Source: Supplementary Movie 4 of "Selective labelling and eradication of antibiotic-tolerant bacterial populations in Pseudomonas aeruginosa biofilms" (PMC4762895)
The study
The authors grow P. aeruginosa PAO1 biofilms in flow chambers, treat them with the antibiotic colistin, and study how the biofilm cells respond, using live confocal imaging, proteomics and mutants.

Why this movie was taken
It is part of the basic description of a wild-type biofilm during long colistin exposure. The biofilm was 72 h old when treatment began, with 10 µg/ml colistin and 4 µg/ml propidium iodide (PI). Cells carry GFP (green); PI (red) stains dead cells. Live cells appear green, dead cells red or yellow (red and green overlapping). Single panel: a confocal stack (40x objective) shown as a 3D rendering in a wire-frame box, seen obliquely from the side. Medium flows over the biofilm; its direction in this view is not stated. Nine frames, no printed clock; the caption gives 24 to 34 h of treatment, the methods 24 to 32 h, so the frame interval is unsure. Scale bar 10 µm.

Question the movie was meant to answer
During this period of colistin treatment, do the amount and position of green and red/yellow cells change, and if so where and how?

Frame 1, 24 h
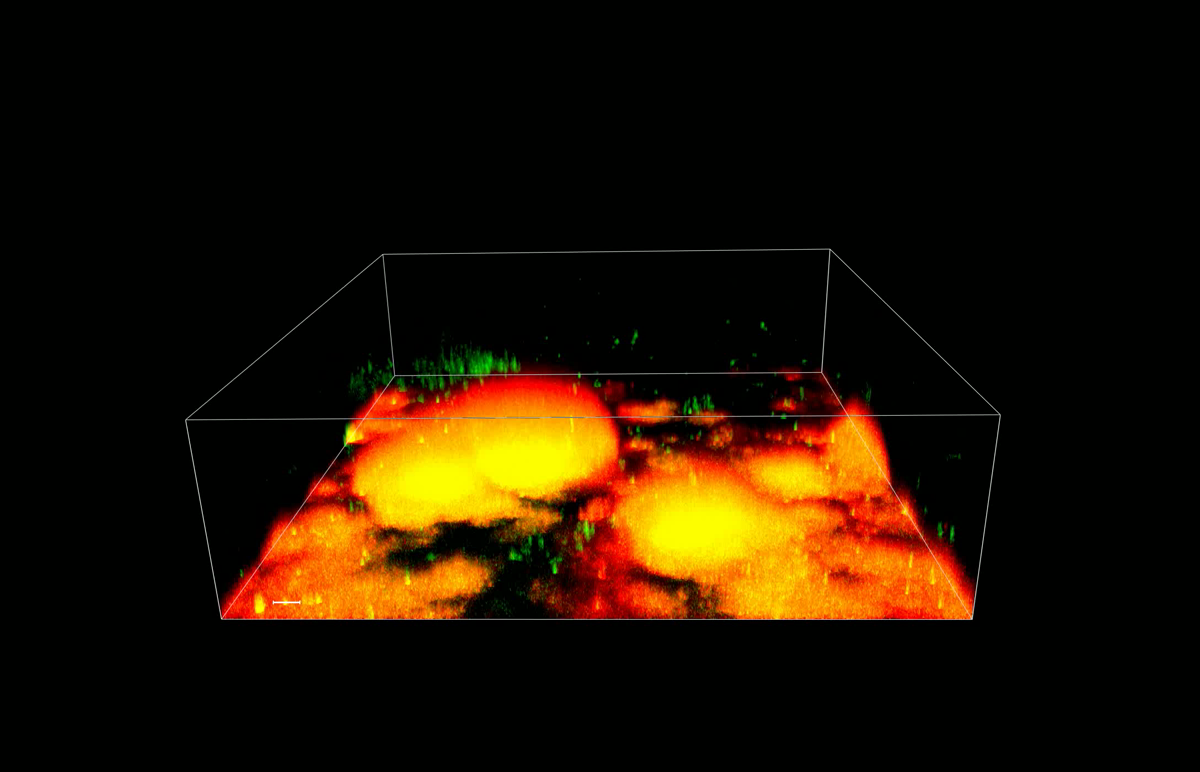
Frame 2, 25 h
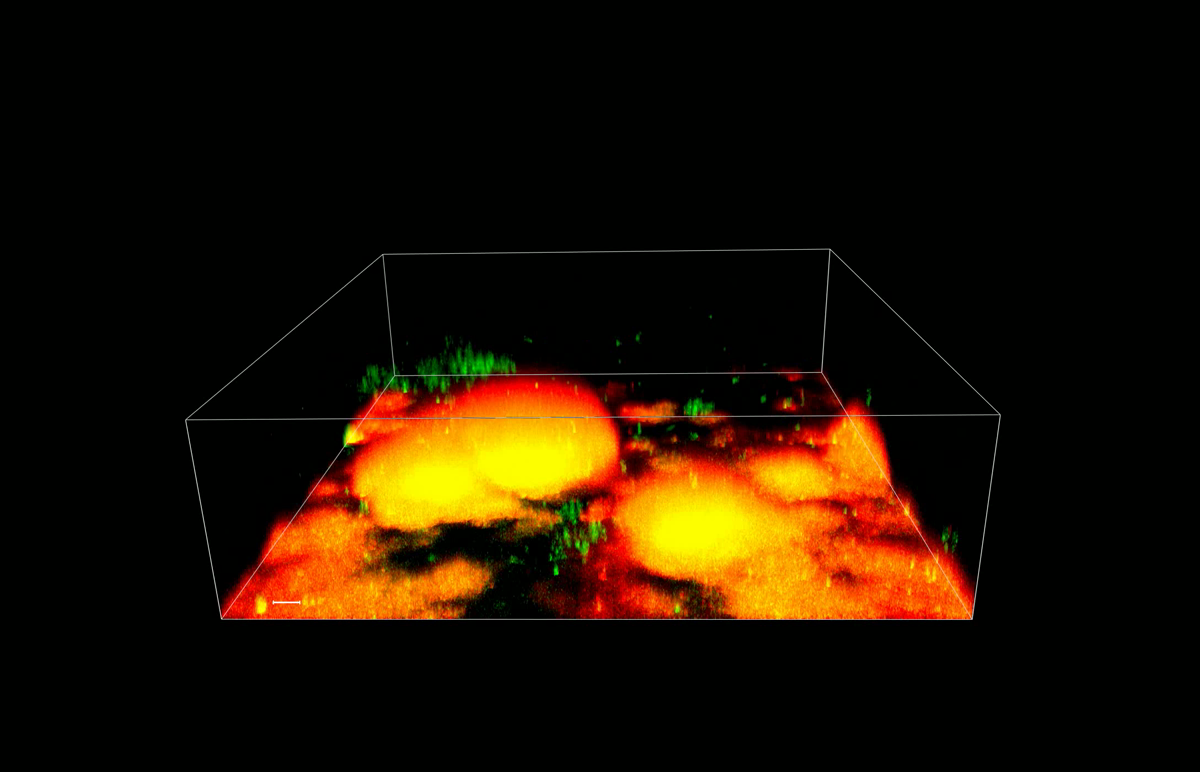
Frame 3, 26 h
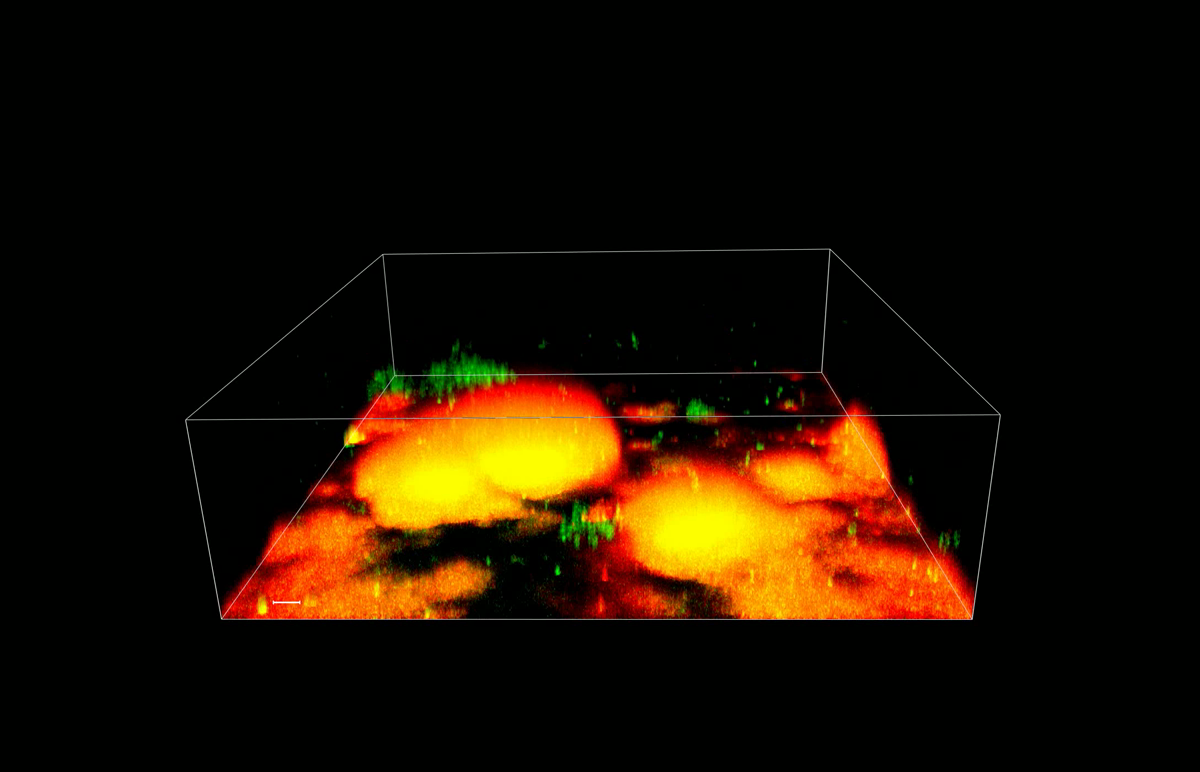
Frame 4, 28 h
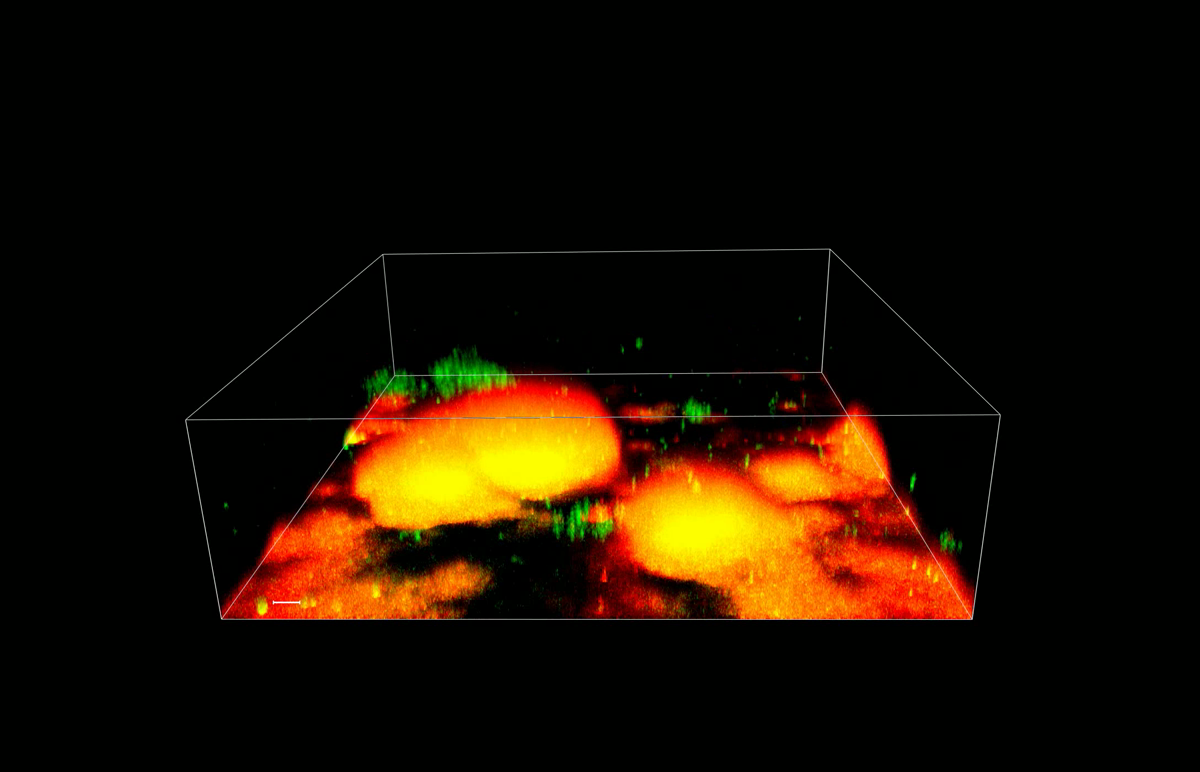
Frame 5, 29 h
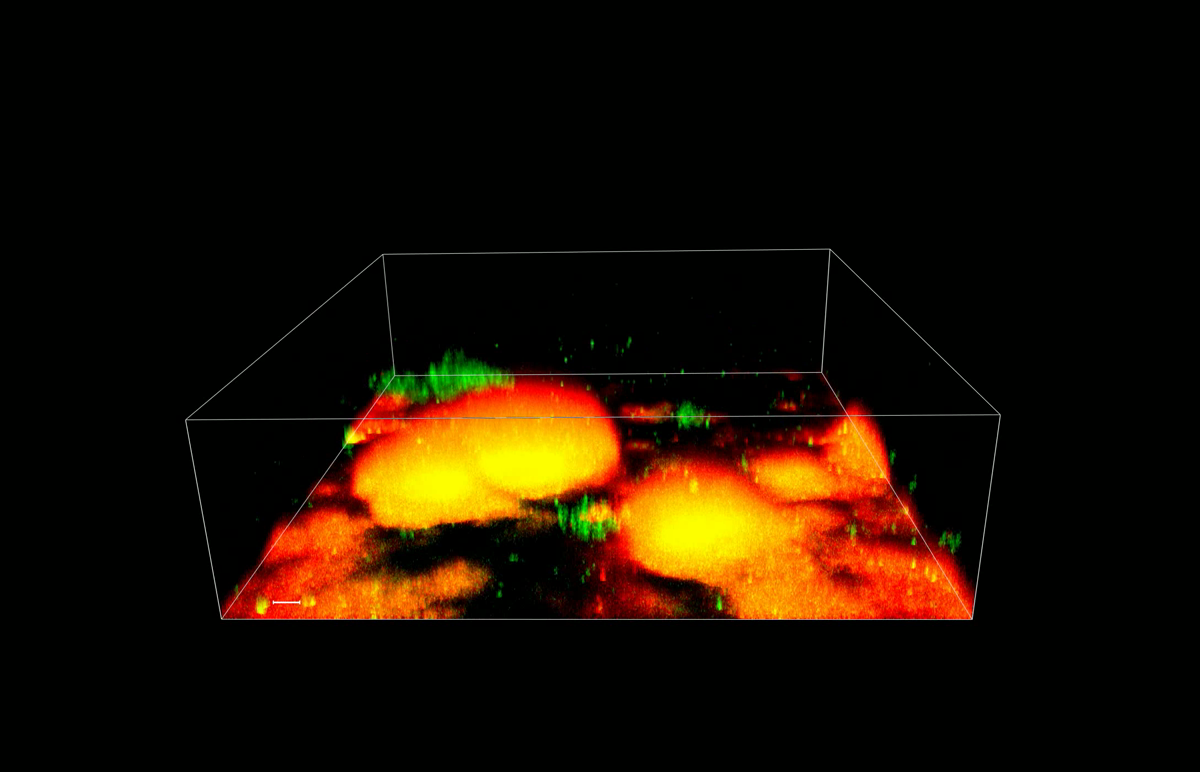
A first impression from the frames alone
Colistin survivors gather quickly from loose scatter into one compact band. Seen: GFP-positive, PI-negative cells are strung loosely across the channel at frame 1, denser at frame 2, and by frame 3 form one nearly continuous band with emptier outskirts. The dead landmarks do not move, so this is not sample drift. Inference: filling of the centre while the outskirts empty fits active convergence better than growth in place, so cells long exposed to a membrane-attacking drug probably still have the energy to move. Type IV pili are a plausible motor from established knowledge, but they are not shown here. Detachment of outlying cells combined with capture or division in the middle is not excluded.

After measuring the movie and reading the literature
Bacteria surviving colistin gather into one clump
After about a day of colistin, scattered living bacteria beside one dead colony became a clump, a movement the source paper already reports and tracks for this same cluster, though cell movement and cell gain cannot be separated here.

What could not be tested comes first. Frames are roughly an hour apart, so no cell can be followed, and these movies contain no motility mutant or division marker. In the top view the gain near the clump (355 px) far exceeds the loss beyond 45 px (48 px). Pure gathering is therefore not shown.

What is seen: beside one dead microcolony, scattered green survivors became a clump in the first three frames. Dead landmarks moved at most 0.4 px. Green within 25 px of the final centre rose from 70 to 829 px and green beyond 50 px fell from 369 to 133 px. The band partly reopened at frame 4 and later became a solid clump around a small dead fragment.

Red dead material fades meanwhile, which could uncover green. A contrast measure that ignores red still moves from outskirts to core at near-constant total, and its green-dominant pixels alone fall outside from 243 to 96 and rise inside from 75 to 330. Median spot distance falls from 75 to 30 px. In the top view, spot distance also falls, 43 to 27.5 px, but spots rise from 21 to 32.

The top view is the same biofilm, so there is no independent replicate. There, 5 of 5 clusters have a smaller radius of gyration at frame 3, but the area outside the core clearly fell in only 1 of 5, and rose in three, including this cluster with a tight core. Radius can fall simply because the core gains cells. I withdraw the idea of one gathering phase shared by all clusters.

The best account is relocation plus a gain in cells, from recruitment or division. The 11 um shift across the flow favours active movement over pushing. Relocation as main cause is about 60% likely. Motility and pili are untested for this event.

The paper already reports it. Text and Methods describe tracked aggregates moving towards dead microcolonies independently of flow, and Figure 1c draws tracks for this very cluster. Figure 3 links type IV pili to the tolerant population; Supplementary Figure 5 shows only red with an iron chelator, so lost migration there is not separable from lost survival. Figure 6 includes both expansion and migration.

The nearest opened paper is the source itself. What is left is a compactness measurement and a mass balance that does not close: details of a reported result.

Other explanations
1. Growth in place. For: top-view green area and spots rise each frame and CFU recover 12-48 h. Against: the side-view area doubles once, then stalls for several frames, and the far outskirts thin. About 15% as main cause in frames 1-3; likely important later.
2. Outlying cells detach while others are captured from medium or divide centrally. For: single cells appear and vanish away from clusters; the top-view gain exceeds local loss. Against: side-view loss and gain are similar in size and simultaneous. Not excluded. About 17%.
3. Display artefact: fading red uncovers green. Real for part of the total gain; does not explain loss of green-dominant outer pixels. About 5%.
4. Flow pushing, matrix contraction or projection change. Against flow: shift is across it; against projection: both views agree. Contraction untested. About 3%.

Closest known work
PMC4762895 (opened; source and nearest): same field, same cluster, movement tracked. Left as new: only a compactness measurement and the unclosed mass balance.
PMC13390480 (opened at motility passages): motile transcriptional clusters in colistin-treated PAO1 biofilm; no passage on survivors gathering was returned.
PMC11389416 (not opened, abstract only): pilus-mediated attraction to S. aureus; different target, no colistin.
PMC5654934 (not opened, abstract only): proteomics of tolerant biofilm regions.

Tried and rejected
Sample drift. Threshold choice (4 of 4 settings agree). Fading red as the sole cause. Uniform scatter at frame 3; frame 1 in the side view does lie within that null. A wide crop including another cluster showed no contraction (radius 112, 114, 112 px), since that cluster dominates it. My first report claimed that growth follows gathering at all clusters at once; a check does not support it and the claim is withdrawn. Movies 1-2 as negative controls: uninformative. Own single-cell tracking not attempted: hourly frames are too sparse.

